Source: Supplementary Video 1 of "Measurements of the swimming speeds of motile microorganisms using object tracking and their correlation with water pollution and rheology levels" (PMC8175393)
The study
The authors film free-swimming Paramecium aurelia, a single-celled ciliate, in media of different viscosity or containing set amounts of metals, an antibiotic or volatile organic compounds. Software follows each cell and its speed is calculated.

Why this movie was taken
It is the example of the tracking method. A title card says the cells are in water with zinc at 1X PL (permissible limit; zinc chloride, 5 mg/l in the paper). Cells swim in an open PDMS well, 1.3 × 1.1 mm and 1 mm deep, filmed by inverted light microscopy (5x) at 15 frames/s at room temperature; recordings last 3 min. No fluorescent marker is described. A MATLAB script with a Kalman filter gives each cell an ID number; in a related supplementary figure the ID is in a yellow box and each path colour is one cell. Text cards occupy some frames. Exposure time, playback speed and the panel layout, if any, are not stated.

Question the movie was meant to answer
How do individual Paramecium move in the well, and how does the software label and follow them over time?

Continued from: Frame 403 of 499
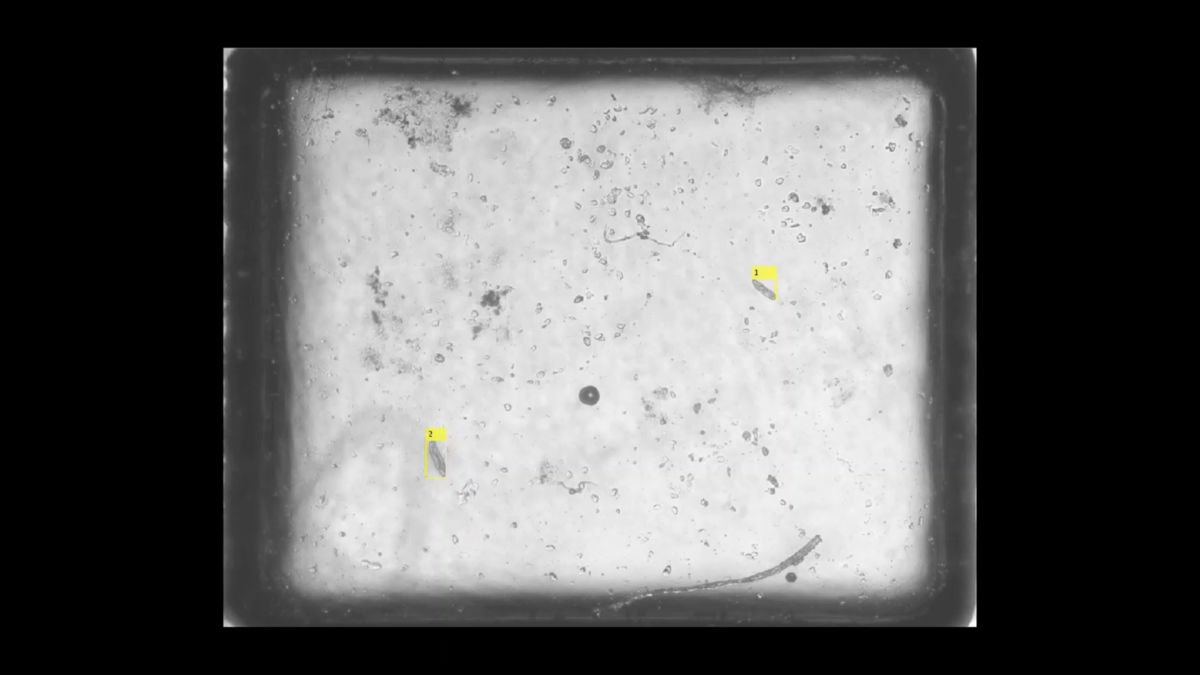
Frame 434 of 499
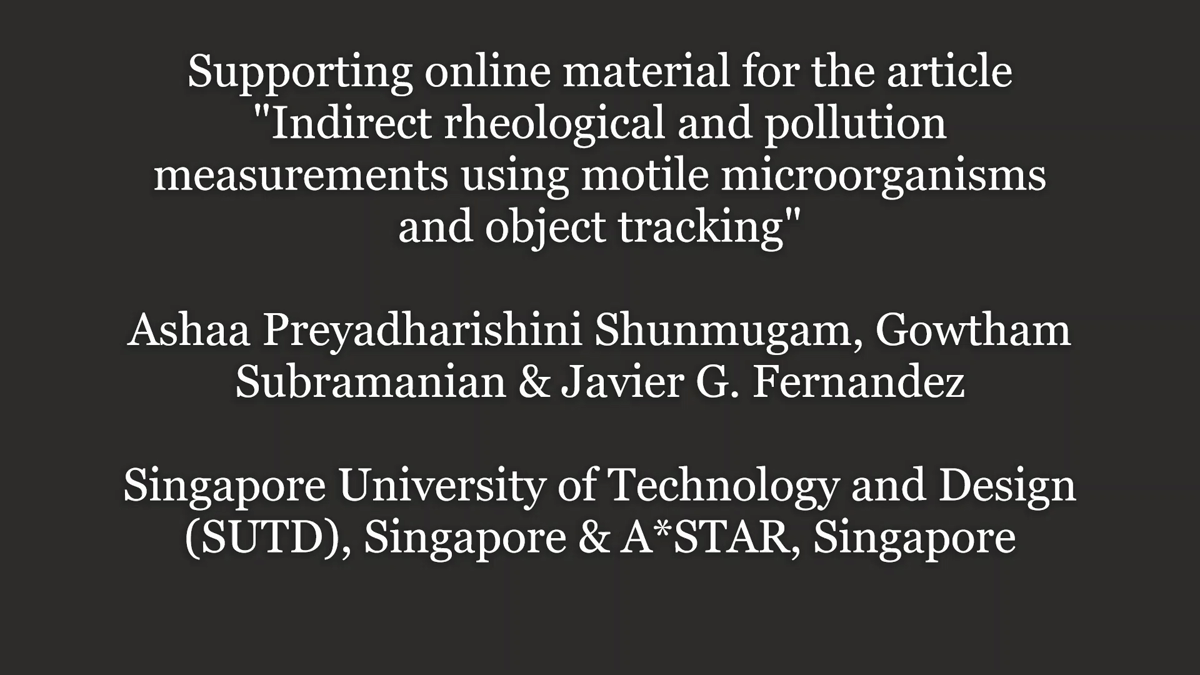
The Paramecium are out of view behind a closing credit card, so this interval shows no new behaviour. How cell 1's pause ends, and whether cell 2 reacts to the particle ahead, stay unknown.

The card's title names the larger aim: using swimming cells as indirect sensors of viscosity and pollution. That qualifies my first note. Without inertia, speed reflects ciliary thrust set against viscous drag, so it reports ciliary output only when viscosity is known and the cell's path is adequately resolved. A thicker medium and a toxin that weakens beating could both slow a cell.

In the footage shown, two cells in zinc pivoted, slowed and cruised at different times. Cell 2 made one probable avoiding reaction and later sped up past the debris; cell 1 made one, with a weaker second backing and turn soon after. Propulsion and steering were therefore not abolished, but two cells without an untreated control cannot show whether zinc altered them. The tracker carried both IDs through these changes.

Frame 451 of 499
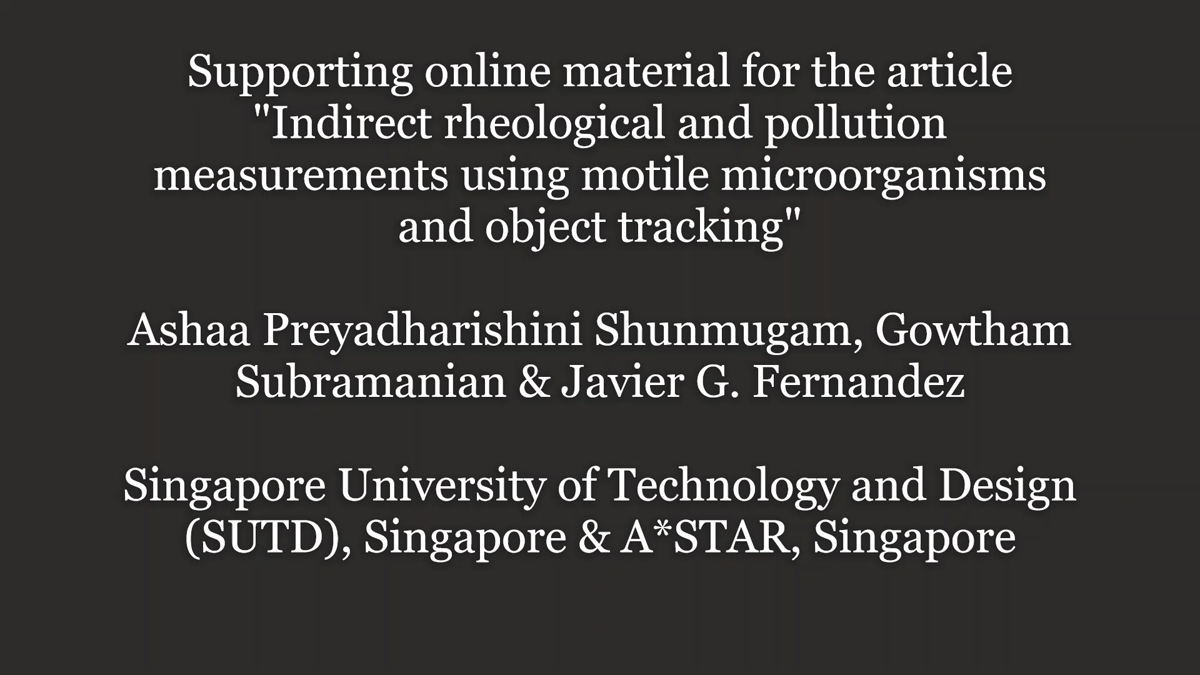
The Paramecium stay out of view behind the unchanged closing card, so this interval adds nothing about their ciliary beating, steering or response to zinc. How cell 1's near-stop ended, and whether cell 2 reacted to the particle ahead of it, remain open. The evidence is still the earlier footage: both cells could propel and reorient themselves in zinc, but without untreated cells or a known playback speed, it cannot show whether the metal changed how fast they swam or how often they turned.

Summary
Paramecium swims by beating thousands of cilia. In other work, front contact can let calcium into the cilia and reverse their beat, producing backing, a pivot and a new heading. The movie fits this scheme, though neither cilia nor calcium is visible.

Cell 1 probably made an avoiding reaction beside a filament, backing, pivoting by a right angle and moving off about 0.6 of its length (91-139). It then slipped back slightly and turned the other way (146-181), the same end pointing at the filament again. It advanced past the filament's tip, paused and turned (181-241), swam away close to its long axis (241-391) and nearly stopped by 403, with a small loose particle just ahead.

Cell 2 slid along the well wall, turned while hidden in shadow and left (91-159), slowed and recovered (181-227), then nearly stopped, backed about 0.3 of its length and pivoted after its front overlapped a particle (241-268). It resumed swimming with the same end leading (268-281). It slowed near debris and turned slightly without reversing (316-343), then swam about one and a half times as fast as on its approach, to 403.

Each image is held for about six frames, so moments when both cells freeze are playback holds. Title and closing cards (24-25, 434-451) show no cells.

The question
Partly answered. The cells alternated axial runs with pauses and pivots, each on its own schedule; cell 2's backing and turning (241-268), and cell 1's near-stop while cell 2 cruised (391-403), show this best. The software draws a numbered box around each cell and updates it as the cell moves. Cell 2 was missed in the wall shadow at 91, numbered at 100, carried by a "predicted" label while it faded and turned (106-138), and detected again as 2 at 139. IDs 1 and 2 were kept through later turns and pauses (181, 363), although digits sometimes blurred. No path lines or speeds appear, crossing cells were not tested, and two cells without a control cannot reveal a zinc effect.

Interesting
1. Cell 2 reversed after overlapping a particle (241-268) but near debris only slowed and turned, then sped up (316-403) while cell 1 did not. This could reflect graded mechanosensory depolarisation followed by hyperpolarisation. In P. tetraurelia only about 10% of contacts with pillars cause an avoiding reaction, often after a delay (PMC10206458), so the difference could also be chance. The speed gain is clear; its cause has low confidence, because depth and contact are unresolved. Touching the front or rear with a calibrated microneedle while recording membrane potential and ciliary beating would test it.

2. Cell 1 reversed its sense of turning near the filament: about 85 degrees one way (91-126), then over 120 degrees the other way (139-208) with little travel until late. Two successive avoiding reactions, the second weaker, or loose attachment could explain this. The turning is clear; its cause is uncertain. High-speed imaging of cilia and nearby flow, with and without filaments, could separate these.

3. Both cells look small, about 55-75 µm if the stated well width gives the scale, against 100-150 µm typically. Cells in the paper's metal-free methyl cellulose movie occupy a similar fraction of the well (about 55-70 µm on the same scale), so shrinkage in zinc is an unlikely cause; a small or starved culture, or a wrong scale, fits better. Confidence is moderate that it is not zinc. A stage micrometer would tell; size matters because it changes drag and therefore speed.

